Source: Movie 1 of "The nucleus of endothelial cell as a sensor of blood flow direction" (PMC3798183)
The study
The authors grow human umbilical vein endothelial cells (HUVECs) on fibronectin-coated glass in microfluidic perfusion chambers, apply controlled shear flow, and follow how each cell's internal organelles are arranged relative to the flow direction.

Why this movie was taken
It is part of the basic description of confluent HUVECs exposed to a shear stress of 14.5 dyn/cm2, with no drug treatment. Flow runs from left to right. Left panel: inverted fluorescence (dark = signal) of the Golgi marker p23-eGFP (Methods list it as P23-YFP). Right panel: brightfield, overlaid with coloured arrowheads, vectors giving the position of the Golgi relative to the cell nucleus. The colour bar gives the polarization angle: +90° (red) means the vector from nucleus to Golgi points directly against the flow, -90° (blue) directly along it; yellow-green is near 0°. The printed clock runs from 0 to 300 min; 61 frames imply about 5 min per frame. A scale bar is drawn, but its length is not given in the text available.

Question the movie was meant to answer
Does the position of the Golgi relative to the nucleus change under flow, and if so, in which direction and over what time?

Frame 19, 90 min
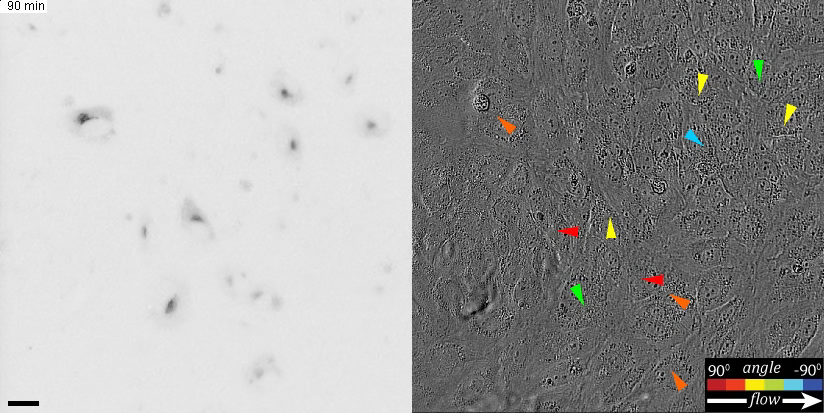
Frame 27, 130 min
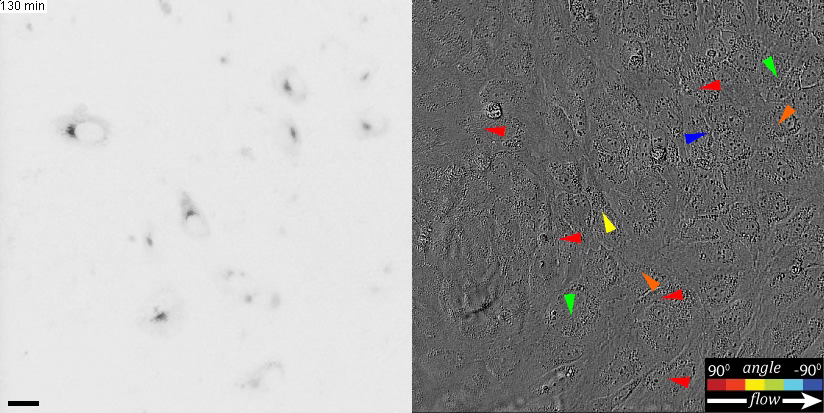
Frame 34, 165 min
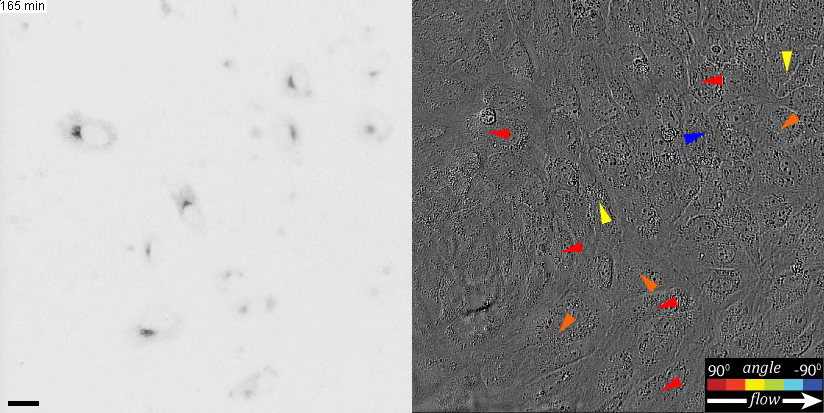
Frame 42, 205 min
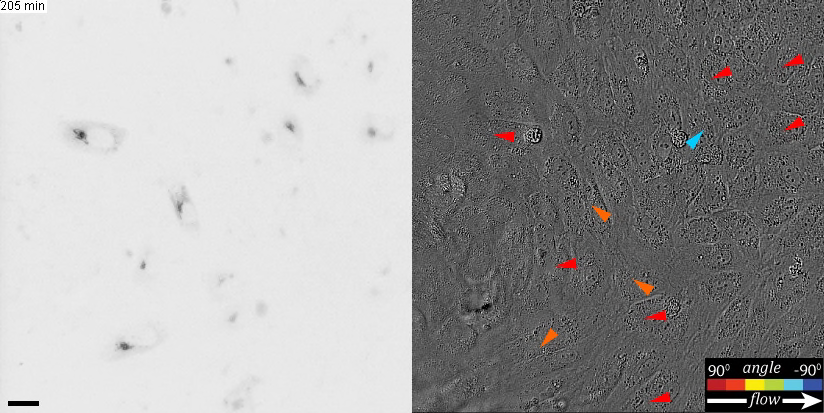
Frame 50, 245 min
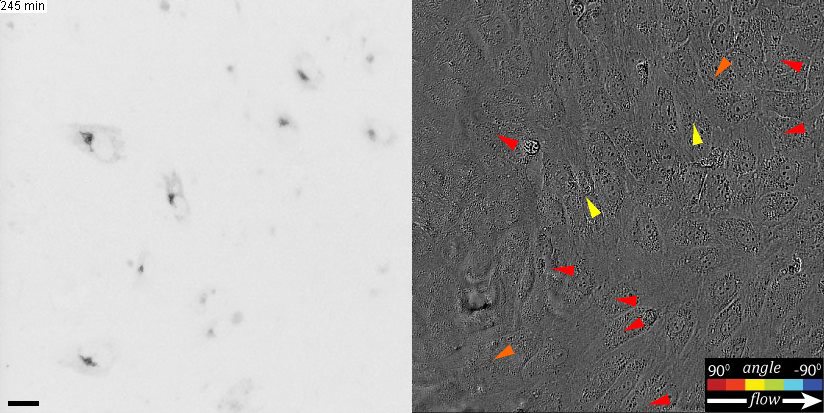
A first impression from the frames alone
A rounded body crosses the layer at right angles to flow, docks on the upstream side of the slowest cell and vanishes as that cell turns. Seen: a round, granular, sharply outlined body starts just downstream of the central cells. Between about 0 and 165 min it moves roughly two scale-bar lengths across the flow, with little downstream displacement. From about 150 to 210 min it lies within about one scale bar of the opposing cell, on its upstream side. It is present at 210 min and absent from the sampled frame at 220 min. The cell's vector is directly downstream for most of 100-180 min, as the body approaches and docks. It then turns crosswise by 210 min and is upstream of crosswise by 230 min. The notes attribute the delay only to unspecified local conditions. Inference: an attached body could shield or distort local shear, press on the cell, or signal to it, and its loss could release the response. Turning had already begun by 185 min, before the body vanished, so this is one temporal coincidence and not evidence of cause. The body could be a rounded or dying endothelial cell, or a cell crawling on the layer. Movement across the flow without being swept downstream suggests it adhered, or was carried by a cell beneath.

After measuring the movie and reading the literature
Loose round cell drifts past slow endothelial cell
A small round cell or cell remnant moved sideways to the flow over a blood-vessel cell layer and ended beside the slowest-turning cell, but that cell was late before it arrived, another cell with a nearer body turned early, and the next two slowest cells had no such body, so a causal link is not supported.

The tests that would settle cause, such as local flow maps, beads placed on chosen cells and labels for membrane and viability, cannot be run here. What follows is one body beside one late cell, in one field of 11 annotated cells.

The body is real. It is about 10 um wide, sharply outlined and faintly visible in the Golgi channel. It is present in every frame from 0 to 215 min and missing from both channels at 220 min. In three hours it moved 48 um across the flow and 6 um with it, then slid 9 um downstream towards the lagging cell. That cell is the last of 11 to pass crosswise, at 220 min, and its steepest turn spans the body's loss.

Three measurements count against a delay caused by the body. First, order: the cell pointed downstream from the start with the body 54 um away, and most strongly at 105-125 min with the body still 34-37 um away. Second, a body without delay: the upper-left cell, with a body 9-22 um from its Golgi, passed crosswise at 60 min and was near fully upstream by 115 min. Third, delay without a body: the next two slowest cells, crossing at 140 and 165 min, had no rounded body nearby.

Some measurements go the other way. The axis swung back downstream, from about -52 to -70 degrees, as the body came within 22 um. The turn is unmistakable only from 210 min, two frames before the body is missing. One cell slow to reach 45 degrees had body-like features close by, though the detector is not specific. The upper-left cell later lost its upstream axis after its body crossed it. A short-range contact effect is therefore not excluded, but it rests on two events of opposite sign.

I conclude that a loosely attached cell or remnant, probably a rounded or dying endothelial cell, passed by chance near the slowest cell of a variable group. Identity, means of movement and cause are inferred. My layer-drift tracker failed its positive control, and the other movies cannot test the idea.

The source paper plots the average polarity rise and explains it by drag on the nucleus. Its Fig S1 shows similar round bodies, unremarked. The nearest papers opened concern Golgi polarization under flow in zebrafish and mediators from nonadherent HUVECs. No search found this specific link. What remains new is only the description of a single passage.

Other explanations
1. Attached body shelters the cell or distorts local shear and delays it; loss releases it. For: upstream position at 150-215 min, 1 temporal coincidence, angle back to -70 at 160-180 min. Against: lateness precedes the body's approach; 1 of 2 body-bearing cells was not delayed; 2 of 2 next-slowest cells had no body; the angle reached -14 before loss. About 5%.

2. Short-range contact pushes or signals to the cell. For: the body slides 9 um to within 12 um of the Golgi as the angle changes fastest; the upper-left cell loses its upstream angle (82 at 225 min, 31 at 260, 16-34 after) after its body crosses it and lies over the downstream side of the nuclear region. Against: 2 events, opposite signs, about 40 min delay in the second, no height or membrane label. About 7%.

3. Reverse cause: movement of the turning cell or its neighbour dislodged the body. Timing allows it; untested. About 5%.

4. Artefact of focus, overlay or tracking: loss is seen in both channels and the body is followed in every frame. About 1%.

How the body moved is open. A hand-followed granular landmark beside it shifted about 20 px across flow against the body's 74 px, which argues against simple carriage, but the automated drift tracker failed its positive control.

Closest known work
Nearest opened: PMC3798183 itself: same movie and mean upstream shift. What is left as new is only a description of one body's sideways path beside one late cell.
PMC4895482 (passages opened): zebrafish Golgi reporter, downstream-to-upstream Golgi shift, reversible, different between vascular beds. No attached body.
PMC7867347 (passages opened): nonadherent HUVECs lose viability and can release mediators affecting adherent HUVECs. Same likely kind of object; no flow polarity in the passages seen.
PMC7960671 (opened, a check, search words found almost nothing): by its abstract, flow and VEGF control of polarity; no attached body there.
PMC5712531 (abstract only): endothelial cells can engulf dead cells.
PMC12910434 (abstract only): HUVEC nuclei range from flat to tall; a possible, untested source of cell-to-cell difference.
No hit in 8 searches described an attached body delaying Golgi polarization; searches cover titles and abstracts only.

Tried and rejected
Automated layer drift: recovered an imposed 1-2 px shift but lost the visibly moving body (ended at y=183, not 132), so its values are not used. Radial ring profile: clear 7-8 px radius in 3 of 5 frames only. Automatic track of the upper-left body fails from frame 38 under the overlay mask; later positions judged by eye. Body detector: sensitive (80 of 80) but not specific, so used only for absence. My earlier wording that the axis drifted steadily back as the body approached, and that turning clearly began at 185 min, did not survive checking and is withdrawn. One drift script crashed and was replaced. The idea that the body touches the opposing cell from 150 min was rejected: it was still over 20 um from the Golgi.

